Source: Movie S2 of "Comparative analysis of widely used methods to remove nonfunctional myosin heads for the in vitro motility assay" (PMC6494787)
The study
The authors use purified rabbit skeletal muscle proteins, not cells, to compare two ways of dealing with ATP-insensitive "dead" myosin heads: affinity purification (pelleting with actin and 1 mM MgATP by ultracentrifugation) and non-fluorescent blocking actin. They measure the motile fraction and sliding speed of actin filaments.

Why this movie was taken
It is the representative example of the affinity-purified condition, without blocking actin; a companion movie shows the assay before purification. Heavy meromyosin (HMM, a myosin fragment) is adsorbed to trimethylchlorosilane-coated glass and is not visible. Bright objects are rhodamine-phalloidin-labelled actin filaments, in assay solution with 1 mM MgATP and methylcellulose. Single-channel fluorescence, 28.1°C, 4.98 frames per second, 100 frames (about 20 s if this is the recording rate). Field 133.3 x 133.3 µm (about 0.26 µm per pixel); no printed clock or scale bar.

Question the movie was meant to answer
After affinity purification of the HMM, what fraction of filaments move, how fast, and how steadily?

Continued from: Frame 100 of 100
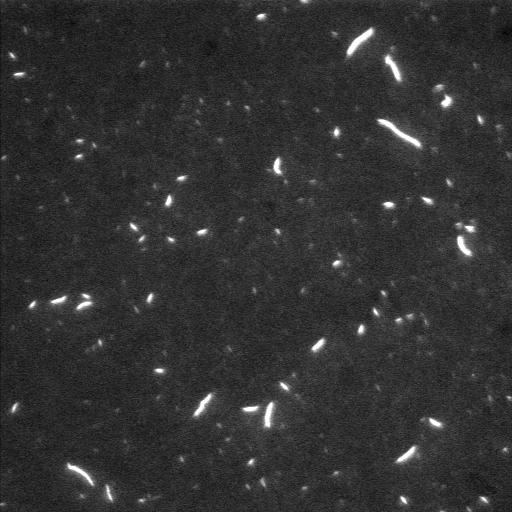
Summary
HMM heads fixed to the glass cycle through binding, power stroke and ATP-driven release. Together they slide each actin filament along its own axis, with direction most likely set by the filament's polarity. From the start to about 20 s (at 0.2 s per frame), nearly every clear filament glided at about 5.7 µm/s. Leading tips steered and bodies followed, even around hairpins. Crossing filaments usually parted without arrest.

A few filaments were held for a while. One short filament stayed put from the start until about 7 s, then glided away, leaving a faint speck at the spot; that speck itself moved off at about 14 s, at half pace. A filament gliding along the left edge was caught at about 4 s and left after about 3 s. Around 11–12 s, one filament folded into a heart shape as its rear pushed against a stalled front, while others rounded up; all had left by about 12.5 s. Another stalled below the centre at about 16 s and was free by 18 s. Slow-releasing heads could explain these holds, but other attachments remain possible, and at least two compact shapes were hairpin turns.

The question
The movie answers this well for clear filaments. About 96% moved at any time (over 1 µm/s across one second), at a median of 5.7 µm/s if the recording rate is 4.98 frames per second; the median stayed at 5.7–5.9 µm/s in every interval, arguing against ATP depletion. Frames 7, 45, 69 and 100 show it best. Motion was mostly even, interrupted by reversible holds (frames 1–40, 53–64, 81–92 and 91–96). No clear filament stayed fixed throughout. About fifteen faint specks did, including one near the lower right edge; if they are held actin fragments, the motile fraction falls to roughly 80%.

In the companion movie, made before purification, about half of comparably bright filaments are stationary by the same measure. Those that move freely are not slower: filaments longer than about 3 µm run at about 6.8 µm/s, against 5.6 µm/s here. In this pair of movies, purification goes with many more moving filaments and steadier motion, not with higher speed. One pair cannot show whether the density of working heads also differed.

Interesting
First, holds lasted from under a second to several seconds, then ended with recovery of normal pace. Normal rigor heads should release within milliseconds at 1 mM MgATP, so damaged but slowly detaching heads, or weak attachments broken by neighbours' pull, are plausible. The speck left by the first tethered filament suggests another exit: the filament may break and leave a piece behind, as motor forces can fragment actin in this assay [PMC7948409]. It could also have lain there beforehand. I am confident of the holds, unsure of the cause. Mapping whether holds recur at the same sites, varying ATP, and optical-trap unbinding measurements would test this.

Second, filaments from about 2 to 12 µm kept speeds within about 10% of each other (about 5.8 µm/s for short ones, 5.3 for the longest). Speed therefore looks saturated even for short filaments. This alone does not show what limits it: detachment is the usual answer, but one study assigns about 40% of the control to attachment [PMC8560993]. Tracking speed against length at several HMM densities would help.

Third, filaments crossed, even head-on, with little slowing or lasting alignment (frames 32 and 74). One might lift over the other while heads elsewhere keep pulling. The crossings are clear; the mechanism is a guess. Two-colour filaments, height-sensitive imaging and different methylcellulose levels could test it.

